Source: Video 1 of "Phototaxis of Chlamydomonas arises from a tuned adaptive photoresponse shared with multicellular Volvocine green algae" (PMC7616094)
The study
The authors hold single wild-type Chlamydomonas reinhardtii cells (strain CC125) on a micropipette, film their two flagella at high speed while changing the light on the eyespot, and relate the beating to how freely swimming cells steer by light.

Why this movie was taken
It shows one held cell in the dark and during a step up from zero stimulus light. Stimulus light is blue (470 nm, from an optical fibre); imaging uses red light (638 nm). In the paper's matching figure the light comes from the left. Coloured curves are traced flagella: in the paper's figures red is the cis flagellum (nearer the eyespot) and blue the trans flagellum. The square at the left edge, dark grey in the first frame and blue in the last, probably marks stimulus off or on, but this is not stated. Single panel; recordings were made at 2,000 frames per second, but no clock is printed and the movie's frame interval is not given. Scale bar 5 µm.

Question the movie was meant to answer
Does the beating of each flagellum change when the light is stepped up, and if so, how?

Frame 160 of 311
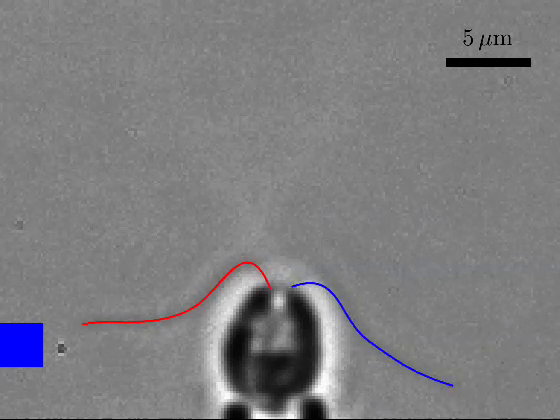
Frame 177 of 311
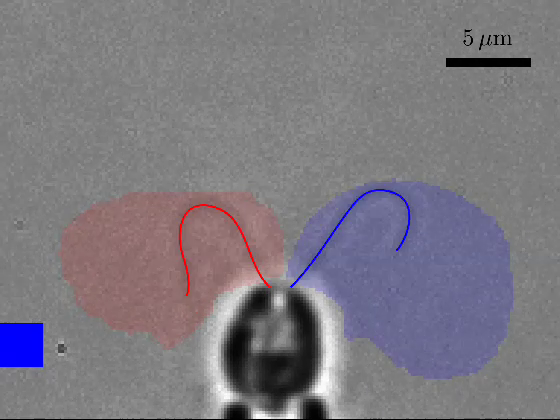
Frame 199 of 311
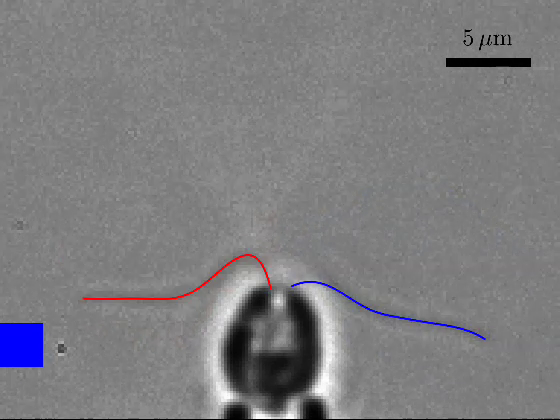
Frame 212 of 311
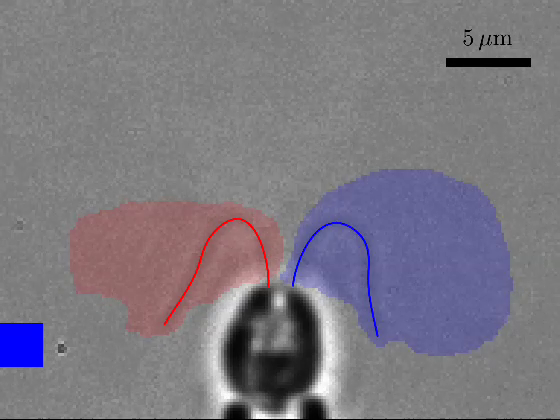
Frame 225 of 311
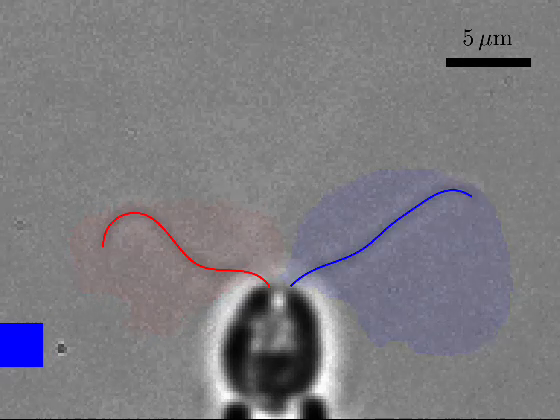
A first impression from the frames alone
A second component in the same direction: both flagella stop short at the rear in light, and this does not relax with forward reach. Seen: the trans tip's rear limit draws in from beyond the view to about 3.3-3.5 µm behind its base. The cis tip also seems to draw in. At a similar sideways position during inward folding it lies about 2.8 µm behind its base at frame 89 (dark) and about 3 µm at frame 169, but only about 2.2 µm at frame 212 and 1.3 µm at frame 293. The notes stressed only the trans rear limit. Forward reach changes in opposite directions and partly returns, but the rear limits move the same way and stay changed. Inference: light may act on two things, an opposite change in bend size or propagation and a shared forward shift of the mean stroke. In-plane tilt of the cell would not move both rear limits forward. Established: the Chlamydomonas waveform can be split into a static mean bend and a travelling wave. A shared loss of static bend is therefore a testable guess.

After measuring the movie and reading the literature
Both flagella stop short after a light step
In one held alga, both flagella swept less far back in the three beats after they began to respond to light, but only the far-side flagellum moved its average stroke forward, so a shared forward shift is not established.

First, what could not be tested. The claim needs recovery over 1-2 s, an unstimulated control and other cells. The film ends about 100 ms after the step, and neither other movie (0 of 2) shows flagella. The static-bend test was run and came out against the claim; the sum test was run and is ambiguous.

Seen. In one cell, after blue light came on at frame 110, both flagella drew in their rear limits in 3 of 3 responding beats. Trans went from 6.8-7.7 µm behind its base (a lower bound, near the image edge) to 4.8, 3.35 and 3.6; cis from 3.0-3.9 to 2.5, 2.2 and 1.8. Cis is often untraced at the rear turn, but the raw flagellum agrees. The first two rear turns after the step are unchanged. Body rotation is about 0.1° or less and traced length is steady.

"Does not relax" is not shown: the film ends near the response peak the paper reports. Coloured patches show the following beat, and the last trans patch hints at return, while cis does not.

Why. Splitting each beat into mean shape and harmonics, trans mean direction swings forward by 15-23° in 3 of 3 beats. Cis mean direction goes forward in 0 of 3, rearward in 2 and is unchanged in 1, while its tip range shrinks in 3 of 3. Shared static-bend loss appears in 0 of 3 beats. The simplest reading, inferred, is trans displacement plus cis contraction, each shortening rear reach.

Against this reading. The cis+trans mean angle moves forward from 196-198° to 190, 184 and 180, still growing, while their difference partly returns. That fits the reader's shared component. It equally fits a trans response that is larger and relaxes more slowly. Trans also loses some amplitude. I put about 75% on no shared shift being needed. Cause and mechanism are untested.

Known or new. The paper reports trans reaching forward and cis contracting, and Fig. 4 shows the shortened rear sweep. The rear-limit numbers and the mean-shape split were not found in the passages read. The original micropipette studies could not be opened.

Lead. The cis phase lag from base to tip steepens in 3 of 3 beats, but the third trans beat steepens too. One cell, three beats.

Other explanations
1. Shared forward mean shift added to an opposite response (the reader's). For: the cis+trans mean-angle sum goes forward in 3 of 3 beats and keeps growing while the difference partly returns. Against: cis itself goes forward of its dark range in 0 of 3. About 18%.

2. Shared loss of static bend. Against: 0 of 3 beats; cis bend is above its earlier range in 2 of 3 and within it in 1; trans is within it in 2 of 3 and 2° below in 1. About 4%.

3. Cell tilt or roll. Against: in-plane rotation about 0.1° or less and steady traced length. Length would miss a small roll. About 3%.

4. Tracing or missing-frame artefact. For: 38 cis frames untraced, mostly near the rear turn; cis tracing wrong at a few frames (128, 248-251, 290-292). Against: raw cis shapes agree. Below 3% for trans, about 5% for cis.

5. Spontaneous drift. The control needed, an unstimulated cell over several beats, is not available. Earlier cis rear limits already vary by 0.9 µm. Against: onset in both flagella after a 30-50 ms delay. Below 5% for trans, about 10% for cis.

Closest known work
Nearest opened: PMC7616094 (source; passages read, figures viewed). Same experiment and response: trans forward, cis contracted, Fig. 4. What is left as new is only the measurement of rear limits and the mean/bend/wave split.
- Rüffer and Nultsch 1991 (not opened; known through PMC7616094 and PMC11098555): opposite cis/trans changes on light steps. It may already contain rear limits; not checked.
- PMC4924999 (opened, passages): splits isolated-axoneme beats into a static and a fundamental mode. Same method; no light step or cis/trans pair.
- PMC3973360 (opened, passages): cis/trans waveforms and phase in held cells; no step response in the passages read.
- PMC11098555 (opened, passages): cis-led coordination under flow load, not light.
- PMC7616084 (opened, passages): in Gonium a step-up lowers beat frequency in both flagella; same-sign light effect, but on frequency.
- PMC13505981 (opened, passages): flagellar calcium and coordination; no rear-limit data in the passages read.

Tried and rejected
- First colour thresholds failed or broke the trans traces; replaced in a check.
- Patch rear edge as a measure of the current beat: rejected, patches show the following beat plus about 0.5 µm.
- Automatic tracing of missing cis frames failed in about half; 21 frames kept by eye.
- First decomposition script had a syntax error.
- Body tilt and foreshortening tested, not found.
- My first version said the shared component was 88% unnecessary and that trans simply shifts. Lowered, because the cis+trans sum moves forward, trans amplitude also falls, and the cis static-bend rise holds in only 2 of 3 beats.
- The first reader's comparison at matched sideways positions was not used, because cis folding depth also changes (minimum lateral 3.5-3.8 to 5.5 µm).

